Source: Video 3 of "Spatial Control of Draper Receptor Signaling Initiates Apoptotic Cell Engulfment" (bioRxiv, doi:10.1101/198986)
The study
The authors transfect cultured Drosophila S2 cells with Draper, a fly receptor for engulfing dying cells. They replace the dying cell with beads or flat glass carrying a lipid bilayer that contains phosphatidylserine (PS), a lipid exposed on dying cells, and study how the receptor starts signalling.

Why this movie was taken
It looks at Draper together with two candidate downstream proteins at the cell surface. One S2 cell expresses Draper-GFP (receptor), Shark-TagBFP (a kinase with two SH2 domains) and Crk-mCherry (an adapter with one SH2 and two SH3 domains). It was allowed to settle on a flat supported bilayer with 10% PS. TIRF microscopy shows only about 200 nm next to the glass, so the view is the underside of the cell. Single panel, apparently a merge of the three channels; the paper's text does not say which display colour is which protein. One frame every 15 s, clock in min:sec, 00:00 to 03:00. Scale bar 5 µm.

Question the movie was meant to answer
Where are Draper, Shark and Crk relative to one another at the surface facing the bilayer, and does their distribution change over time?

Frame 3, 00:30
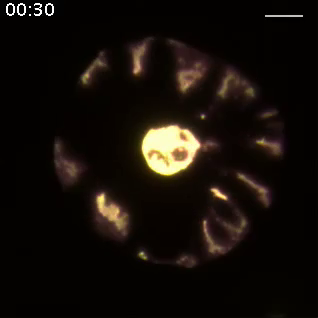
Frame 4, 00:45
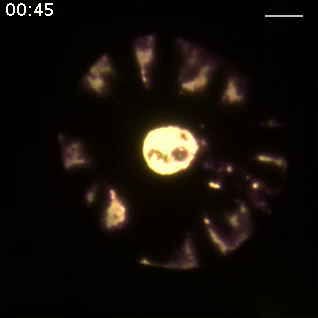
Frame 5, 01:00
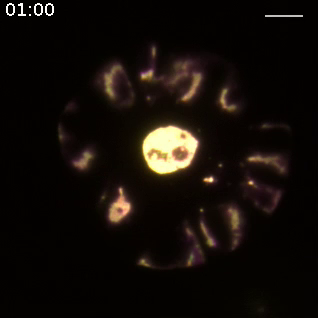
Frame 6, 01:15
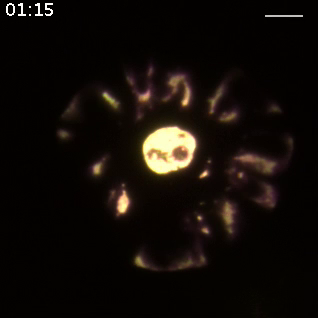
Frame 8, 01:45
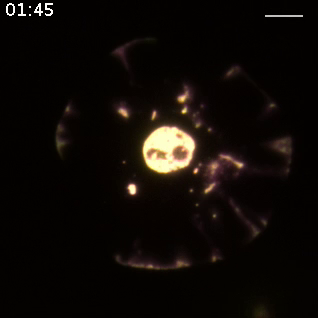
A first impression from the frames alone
Mixed-signal clusters travel inward as isolated bodies and dock on the central patch. Seen: discrete contacts keep their identity over several frames, move inward at mostly 3-5 µm/min, and several join the patch (rod at about 02:00, ring of spots by 02:45, flank cluster at 03:00). They cross a zone where no other membrane is visible in TIRF, so each looks like a small foot touching the bilayer under a raised cell base. Inference: the phagocytic receptor and its signalling partners ride rearward actin flow after engaging PS, rather than signalling only at the rim. Vesicles inside the cell but near the glass are an alternative.

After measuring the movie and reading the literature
Receptor clusters travel inward and join central patch
Clusters of the fly engulfment receptor and its two partner proteins form near the cell's edge, slide towards the middle as separate bodies and join the large central patch, which is what the authors themselves report.

Untested first: what drives the motion, and whether the bodies truly touch the bilayer. No inhibitor, actin speckle or contact image was available in the movies, and no movie lacking PS or Draper was opened.

The first reader said that contacts cross the dark ring as lasting bodies and join the central patch. This is seen. In this one cell six individually followed bodies came within 0.6 µm of the patch, and the crops show fusion of the rod, the top spots and the flank cluster. Sector kymographs show continuous inward ridges. A tracking-free correlation finds inward motion at all three radii tested, with outward and rotated controls near zero. Shuffling frames leaves 0-3 of 13 long inward tracks, and reversing time reverses them. Many detections could not be followed: 9 of 37 near-patch spots gave long backward tracks. Net speeds were 2.4-4.4 µm/min, a little below the reader's 3-5.

The behaviour repeats in 1 of 3 other movies opened: movie 2, Draper alone, with six followed approaches. Movies 4 and 6 are not tests.

The best explanation is PS-engaged receptor clusters carried by actin retrograde flow. The authors state this coupling; here it is inferred. A raised cell base over the ring is plausible, since Ptp69D in Fig. 3C and Lifeact in movie 4 leave similar gaps, though the ring is slightly above outside background. Vesicles remain possible for small spots. They are unlikely for the main bodies, which condense from broad rim contacts, while the three proteins share spots in Fig. 2B; internal Draper bodies in Fig. S2 show no matching Shark.

The source reports all this: retrograde flow at about 1.9 µm/min, co-localised flow in the Video 3 legend, and an arrowed docking in Fig. 2A. The nearest other paper opened shows Fc-gamma receptor and Syk clusters doing the same in macrophages.

One possible remainder is slowing before docking. Comparing steps far from and near the patch, 6 of 6 bodies slowed here (4; flank and rod) and 4 of 5 in movie 2. Against it, pooled movie 2 tracks show no slowing, because of rim jitter; speed here is not monotonic; and one distance bin is imprecise. Events were selected because they docked, and only two cells were measured. Actin flow that carries T cell receptor clusters is known to slow towards the centre. The finding is real, but it is the stated result of this movie.

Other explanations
Vesicles near the glass, about 0.05 for the main bodies, not excluded for small late spots. For: S2 cells hold bright internal Draper bodies (Figs 3B, S2). Against: those bodies are not matched by Shark in the Fig. S2 Shark cell, whereas moving spots carry Shark and Crk; bodies condense from broad rim contacts.
Edge retraction without transport, about 0.07: the rim draws back in some sectors and contributes early; but bodies keep moving after a new rim appears outside them.
Drift, below 0.01: all sectors move inward while the patch centre shifts about 4 px (0.5 µm) or less over frames 3-13.
Blinking in place, below 0.02: continuous ridges, failed time and rotation controls.
Other drivers, for example myosin contraction or membrane tension, overlap with actin flow and cannot be separated here.

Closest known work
Source preprint 10.1101/198986 (passages and figures opened): same observation, same actin-flow account; nothing left as new in the main finding.
PMC4789268 (passages opened), nearest outside paper: Fc-gamma receptor clusters with Syk under macrophages on a bilayer form at the leading edge, move retrogradely and accumulate centrally. Differs in receptor, ligand and cell.
PMC2912367 (passages opened): TCR clusters follow actin flow, whose speed decays towards the synapse centre. Covers the slowing in kind; differs in cell, and the decay is measured on actin.
PMC5560663 (passages opened): cites distinct actin rates in outer and inner zones matching TCR cluster speeds.
PMC8092387 (passages opened): Draper signalling review, no transport in passages read.
Left over: only the slowing, for Draper.

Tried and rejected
First tracker lost or swapped targets and some tracks drifted onto patch glare (r20, r320); only flank and rod kept. Movie 2 scale misread in a check, its numbers discarded; corrected to 77 px = 5 µm. Pooled movie 2 tracks run against slowing (0.26-0.52 µm/min at 4-8 µm, 1.3 at 1-4) because rim jitter dominates, so events were followed singly, which is selective. In movie 3 speed is not monotonic: 3.7 at 6-8 µm, below 4.7 at 4-6, and the 2.5-4.5 µm correlation estimate is poor (1.05, 95% 0.5-4.7, correlation 0.29). Speeds under 1 µm gap discarded for glare. Channel ratios not pursued.

